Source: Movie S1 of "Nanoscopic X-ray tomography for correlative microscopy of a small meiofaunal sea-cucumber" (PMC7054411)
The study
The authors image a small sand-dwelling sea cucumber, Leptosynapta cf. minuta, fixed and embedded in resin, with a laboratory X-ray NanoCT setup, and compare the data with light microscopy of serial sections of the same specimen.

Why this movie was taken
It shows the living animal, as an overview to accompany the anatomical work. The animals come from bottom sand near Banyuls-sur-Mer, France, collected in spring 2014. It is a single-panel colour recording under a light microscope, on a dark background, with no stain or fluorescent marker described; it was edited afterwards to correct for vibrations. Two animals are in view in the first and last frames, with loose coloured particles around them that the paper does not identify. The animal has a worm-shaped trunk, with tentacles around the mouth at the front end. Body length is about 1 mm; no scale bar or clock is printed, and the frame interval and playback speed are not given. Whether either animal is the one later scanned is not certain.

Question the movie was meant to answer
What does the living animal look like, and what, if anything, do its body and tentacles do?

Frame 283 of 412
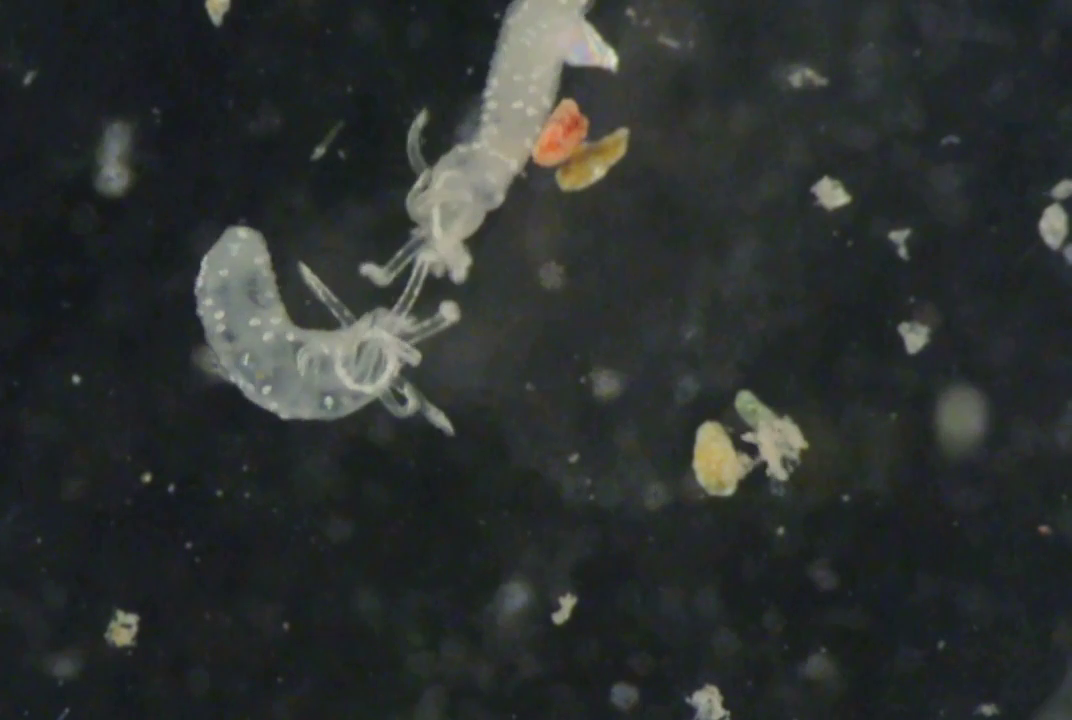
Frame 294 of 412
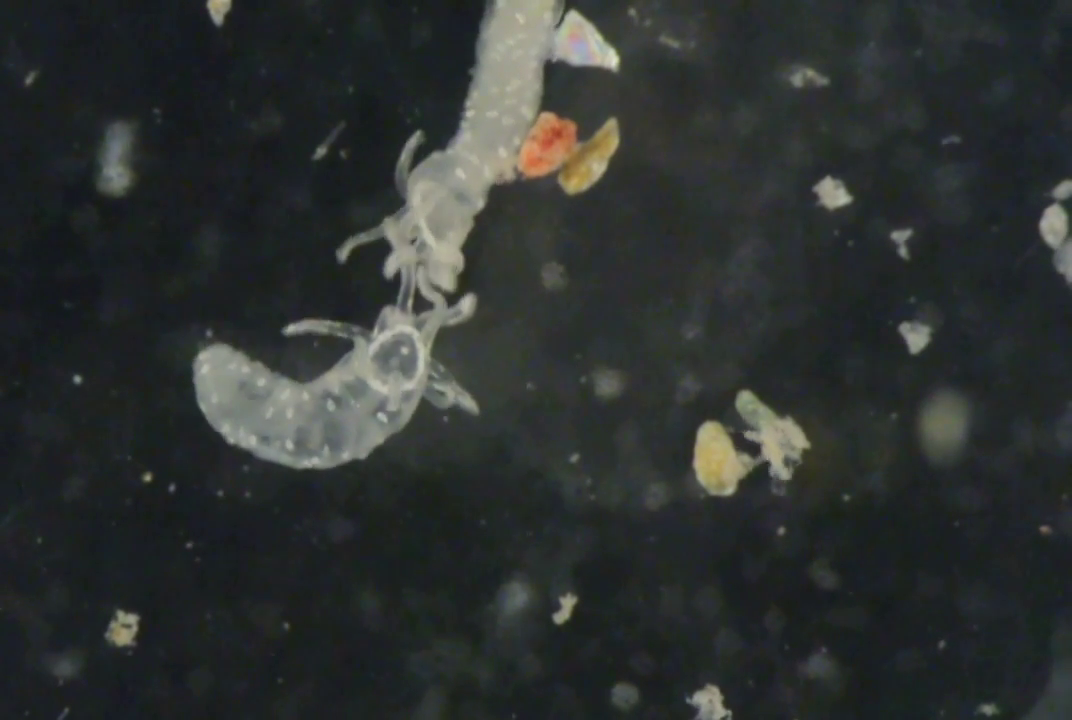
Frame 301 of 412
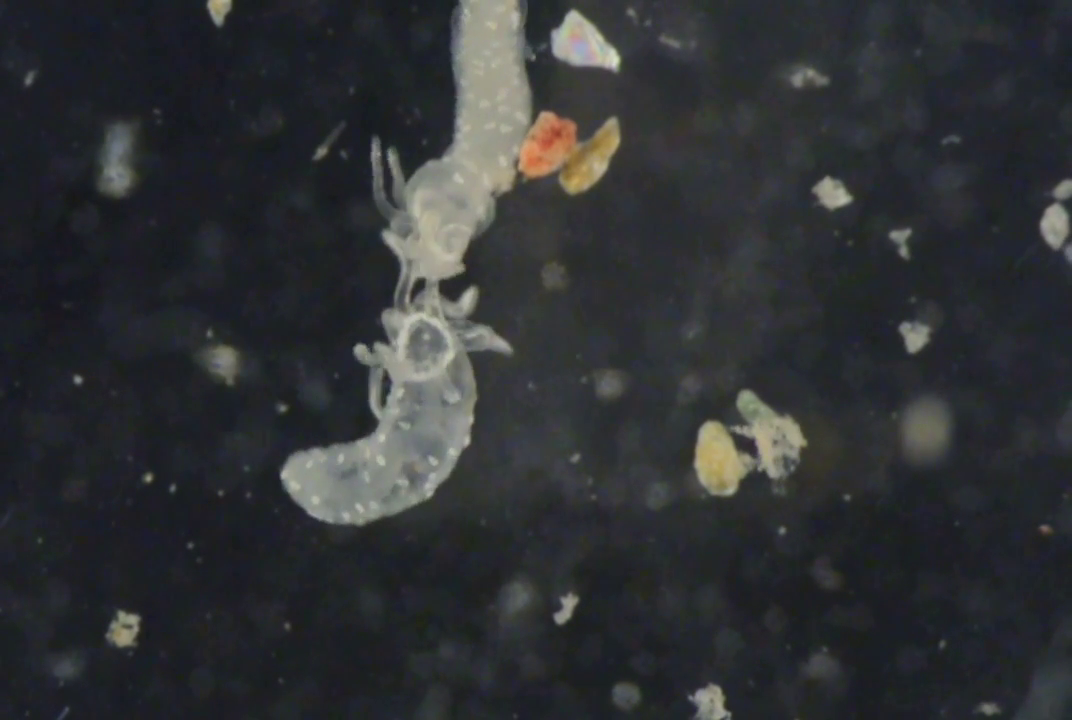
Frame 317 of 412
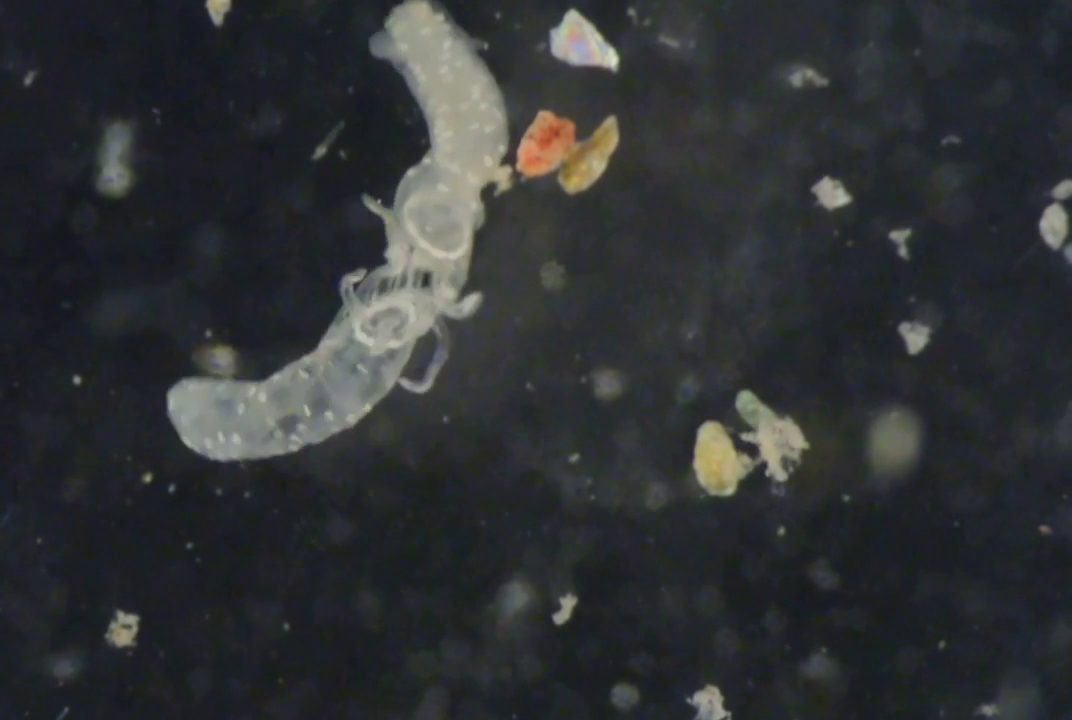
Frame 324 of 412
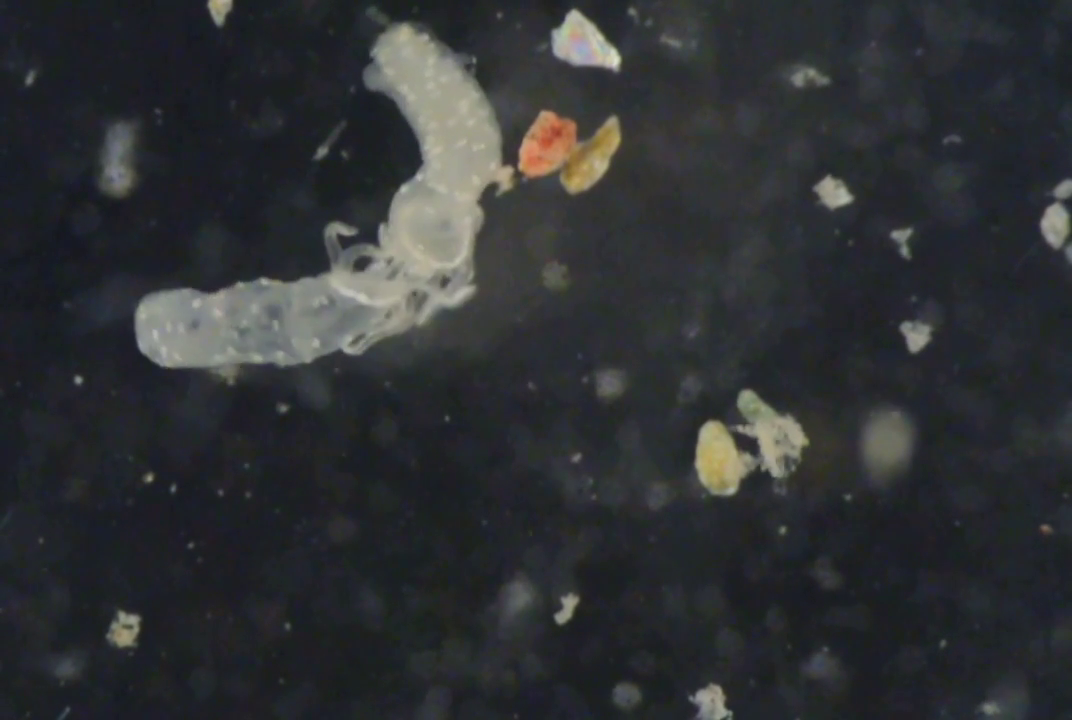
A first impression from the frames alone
Several tentacles form a repeatedly rebuilt crown-to-crown link. One straight bridge at 283-301 becomes a row of parallel strands at 317-318, breaks into crossing bundles at 324-333, loosens around 351, and is rebuilt by 411-412. The freer trunk swings around the link while the strands stay straight, which supports real adhesion. Tentacle adhesion to food and substrate is established in sea cucumbers; adhesion to another individual's crown could be partner exploration, food taking from its tentacles, or simply sticky surfaces meeting. The background mentions no interaction between the two animals. Translucent tentacles can show two edges, so strand number and ownership are uncertain.

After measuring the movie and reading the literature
Two tiny sea cucumbers touch and catch tentacles
In one recorded meeting, the tentacles of two roughly one-millimetre sea cucumbers bridge the gap between their heads, part and meet once more; one of the two animals also touches its partner's body and loose particles with its tentacles, so a special interest in the other's tentacles is not shown.

Two small living sea cucumbers come head to head and their tentacles bridge the gap. What cannot be settled here comes first: whether the tentacles stick, and whether the animals seek each other, needs a side view and inert partners, and this is one pair in one movie.

The bridge itself is visible. Tips touch at 274 and part by 276. At 279 the swollen tip of a lower-animal tentacle, free one frame before, is in the upper crown and stays until about 305. Others join, giving a row at about 310-321. A linked tentacle shows two bright edges about 10 px apart, so the seven lines at 317-318 are about three or four tentacles.

The rest is less tidy than first described. From about 335 the heads overlap in projection. A tip-to-tip V at 364-368 opens by 372. At 390-398 the upper crown faces away, and the crowns re-engage at 399-412. That is one clear gap and one rebuilding.

Evidence for a firm link is poor. Linked and free tentacles are about equally straight. The lower trunk also swings about a steady head at 225-255, before any crown link. Head motions are uncorrelated over 279-410 (axial r 0.01), whereas head and neck of one animal give 0.71 and 0.51. The heads close from 243 to 85 px, but this began before contact.

Other contacts give a partial comparison. The upper animal also touches its partner's body (three contacts seen), grains and debris. One pull is clear: debris beside the orange grain is brought to the upper crown between 368 and 376 as a tentacle shortens. Other signs are weaker than they look. Both measured grain moves are away from the head, as in pushing, and the tail's narrowing under a tentacle is ambiguous. I did not see the lower animal, which owns the first bridge, handle particles, so lack of selectivity is shown for one of two animals.

Ordinary feeding-type probing that catches a neighbour remains the best explanation (inferred, about 60%). Sticky, releasable tentacles are the leading account of holothurian feeding (PMC9293300). Contact without adhesion and partner exploration remain open.

In passages searched and Figs 1-3, the source paper describes no interaction. Its other movies are animations. Eight searches found no paper on crown-to-crown contact. A deciding test would compare contact time and return to live, anaesthetised and inert partners, filmed from two sides.

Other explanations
1. Directed partner exploration or social contact, about 15%. For: heads close from 243 to 85 px and stay near; re-engagement at 399-412; the lower animal was not seen handling particles. Against: upper animal handles other targets too; no coordinated head motion; approach precedes the link; n = 1.
2. Taking food from the other's tentacles, about 3%. For: tentacles enter the other crown. Against: no particle seen passing between animals; the debris pulled at 370-376 came from beside a grain, not from the partner.
3. Overlap or resting contact without adhesion, about 22%. For: upper trunk hides lower tentacles at 335-398; single view; no coupling; grain moves look like pushes. Against for 279-305: one tip stays at the other crown while both heads move tens of px with both rings in focus.
4. Load-bearing tether: not shown. Weak or elastic adhesion is not excluded.

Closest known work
Nearest, opened: PMC9293300, review of holothurian feeding. Same: tentacles adhere to and release particles, with proposed adhesive and de-adhesive cells, including in the one apodid studied. Differs: food particles; the passages read do not describe contact with another individual's tentacles. What is left as new: one filmed instance of crown-to-crown tentacle contact in this species, cause untested.
PMC3435416 (opened): Leptosynapta clarki pushes sediment into the mouth with buccal tentacles, which carry sensory-like cells. Differs: neural anatomy; no paired animals in the passages read.
PMC10053547, PMC5762768 (abstract only): chemical attraction and aggregation in Holothuria. Differs: cues through water, large species.
PMC6122182 (abstract only): reversible tube-foot adhesion in a sea star. Differs: substrate, other class.
Eight searches found no paper on crown-to-crown contact; much of the older synaptid literature may lie outside this collection.

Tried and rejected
Head-motion coupling as evidence of a load-bearing link: none found, same-animal control works. Straightness as tension: fails against free tentacles. Trunk pivoting as an anchored head: also unlinked. Seven lines as seven tentacles: double edges. Grain displacement as proof of sticking, which I first favoured: both moves are away from the head. Tail drawn out as proof of pulling, which I first favoured: weak once measured (frames 222-226 are spoiled by the crop). Splices or duplicates: none. A check failed on a missing library.

